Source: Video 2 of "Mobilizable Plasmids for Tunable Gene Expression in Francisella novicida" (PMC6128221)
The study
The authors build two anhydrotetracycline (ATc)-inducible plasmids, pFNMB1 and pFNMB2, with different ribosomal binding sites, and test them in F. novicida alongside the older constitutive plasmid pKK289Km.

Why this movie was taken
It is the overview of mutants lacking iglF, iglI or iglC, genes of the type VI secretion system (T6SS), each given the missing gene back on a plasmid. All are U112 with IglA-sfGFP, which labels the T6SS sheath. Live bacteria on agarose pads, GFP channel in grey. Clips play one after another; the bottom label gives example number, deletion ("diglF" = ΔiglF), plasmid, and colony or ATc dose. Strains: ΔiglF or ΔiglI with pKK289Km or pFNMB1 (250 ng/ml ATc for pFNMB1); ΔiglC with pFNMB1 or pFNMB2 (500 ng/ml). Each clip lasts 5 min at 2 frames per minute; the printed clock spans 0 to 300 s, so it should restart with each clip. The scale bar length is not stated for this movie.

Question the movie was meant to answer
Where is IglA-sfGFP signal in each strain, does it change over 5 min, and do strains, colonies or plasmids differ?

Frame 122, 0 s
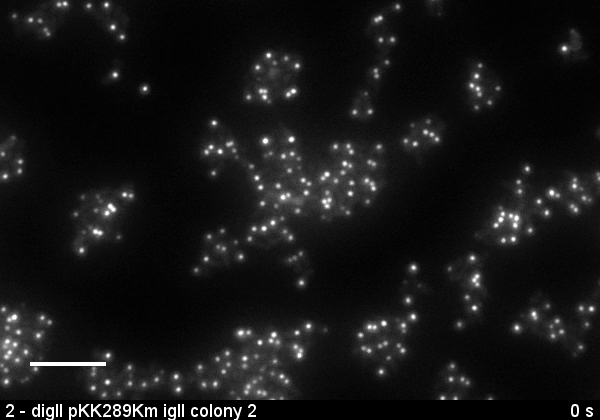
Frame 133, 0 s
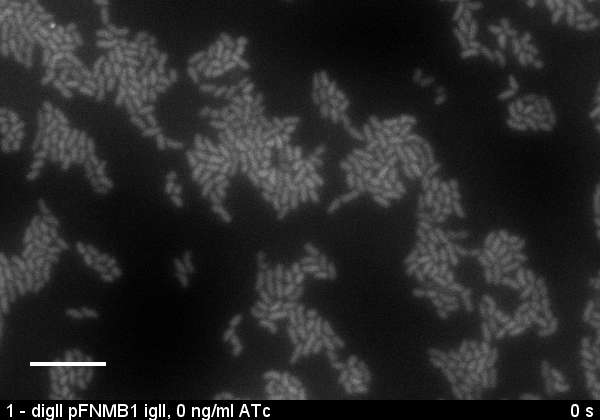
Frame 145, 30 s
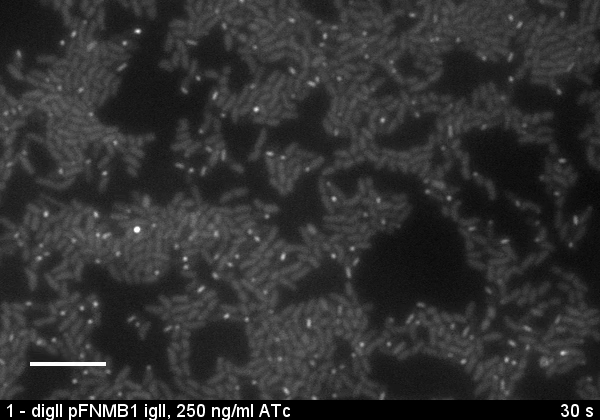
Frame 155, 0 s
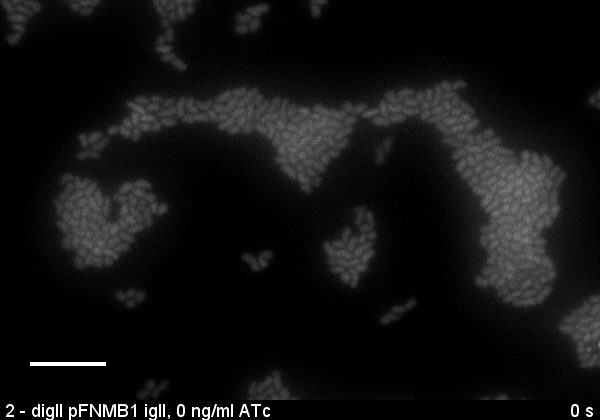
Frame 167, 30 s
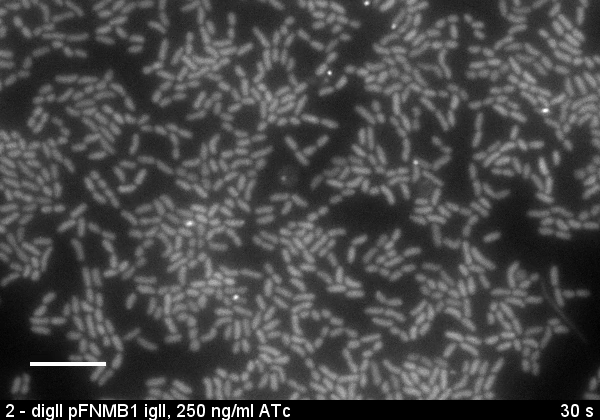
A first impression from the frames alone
A new sheath appears to start at the place where the previous one was just dismantled. Seen, as recorded in the notes: in three cells an IglA rod became a spot, was gone by 180 s, and a focus at the same site by 240 s was elongated by 270-300 s. Inference: the membrane complex or baseplate may survive firing and be reused, or subunits released locally may favour restarting there. Either would mean a cell has a remembered firing site. Chance reuse of a preferred pole is the main rival explanation.

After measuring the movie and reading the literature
Francisella secretion sheath sometimes restarts where it vanished
In at least ten places in one very active clip, a new bacterial secretion sheath started where an earlier one had been dismantled, but the movie cannot tell a remembered site from a cell simply using the same end again.

Francisella novicida builds its type VI sheath from a cell end, contracts it to a bright spot and dismantles it within minutes. Does the next sheath start where the last one disappeared?

The tests that would settle why cannot be run here: there is no pole-age or membrane-complex marker, and my same-end against opposite-end counts were not blinded.

That it happens is clear. The clip (frames 144-154) is steady to 0.15 px. At (213,95) a rod becomes a spot, fades to cell background, and a focus at the same place grows into a rod. Of 14 automatically found pairs within 4 px (3.6 expected by chance), about 10 convinced me by eye. A second very active clip, iglF on pKK289Km colony 1 example 2, gave 16 pairs, about 8 convincing. Sheath-free clips gave none. Static aggregates mimic the automatic signal (16 against 0.8), so only inspected strips count. I claim this for these two clips, not for the other complemented strains, and Video_1 showed none.

A remembered firing site is neither shown nor excluded. Since 821 of 851 sheaths start in the polar region, chance reuse is expected. Random choice of cell and end predicts 7 to 14 same-pole restarts for 600 to 1200 cells, near the 10.5 found above background. But foreground area suggests 1281 to 1921 cells, predicting only about 4 to 7. Pairs at opposite-end distances show a similar excess (9.4 +- 5.9), yet when resolved along the cell axis they are not enriched: 7 along against 11 across, and 6 against 18 in the iglF clip. That test is weak, because only 56-59% of real sheath movements followed my estimated axis and neighbours lie side by side. By eye, same-end cases outnumber opposite-end ones about 10 to 2-5. These results hint at a same-end preference and count against pure chance, without establishing it.

I put random polar reuse at about 40%, permanently unequal poles at 25% and reuse of a surviving membrane complex or baseplate at 25%. Half-micron agreement cannot separate one complex from one pole.

The source passages and Figure 4 that I read do not mention successive sheaths. The nearest paper opened reports that TssA1 in Pseudomonas aeruginosa can stay for another round from the same site. What is left as new is the Francisella case, without mechanism. Fast, longer imaging of separated cells with pole age and tagged PdpB would decide; equal same-end and opposite-end restarts would end the memory idea.

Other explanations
1. Unequal poles, one end persistently more active, no memory (about 25%). For: explains same-end > opposite-end by eye and in the axis test. Against: nothing measured; pole age unknown.
2. Membrane complex or baseplate survives and is reused (about 25%). For: 8 pairs within 2 px (0.7 expected); same-end hint; P. aeruginosa TssA1 can stay for another round at one site (PMC6745524). Against: static aggregates also give tight pairs; 2 px does not resolve a complex within a pole about 5 px wide; no membrane marker.
3. A few very active cells, which raise same-cell restarts above the uniform-rate estimate (about 5% as the main cause). For: activity is clustered. Against: alone it would raise both ends equally, not just one.
4. Local release of subunits (about 3%). For: follows disassembly. Against: dark gaps of one to several frames (inference that subunits spread by then).
5. Neighbour or tracking error (about 2% for all, but explains roughly 4 of 14 in iglI and 6 of 16 in iglF). For: 3.6 of 14 expected by shift. Against: (213,95) and (165,175) lie at field edges with one visible body.

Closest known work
PMC6745524 (opened by word search) is nearest: in P. aeruginosa, after contraction TssA1 vanished or stayed for another round of sheath assembly and contraction from the same site (Fig 5E, text only read). Same: same-site second sheath. Differs: other species, marker for the site. Left as new: same-site restarts in F. novicida's polar system, without mechanism.
PMC5481754 (opened): same reporter and organism; polar initiation 821/851, contraction, ClpB disassembly in about 2-3 min; parts read say nothing about the next sheath's pole.
PMC5924787 (opened): Francisella review, polar assembly, recycling; no same-site statement in the passages.
PMC11323562 (opened): repeated H1-T6SS assembly between P. aeruginosa sisters, attack-triggered.
PMC4604203, PMC7545191, PMC4632598: opened, no reuse statement with my search words.
PMC11881912 (not opened, abstract opening): local repeated assemblies after AFM indentation.

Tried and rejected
On-off-on pixel search: 25 hits, but it selects same-site by design. Random-in-mask null: ignores polar starts and clustering. Within-cell axis count: 10 same, 2 opposite of 12, several false, both opposite ones doubtful. Mask-continuity candidate sheet: removes most opposite-end pairs. Automatic excess as proof: aggregates mimic it. My earlier conclusion that the frequency matches random choice: narrowed after the cell count and axis test in a check went against it.

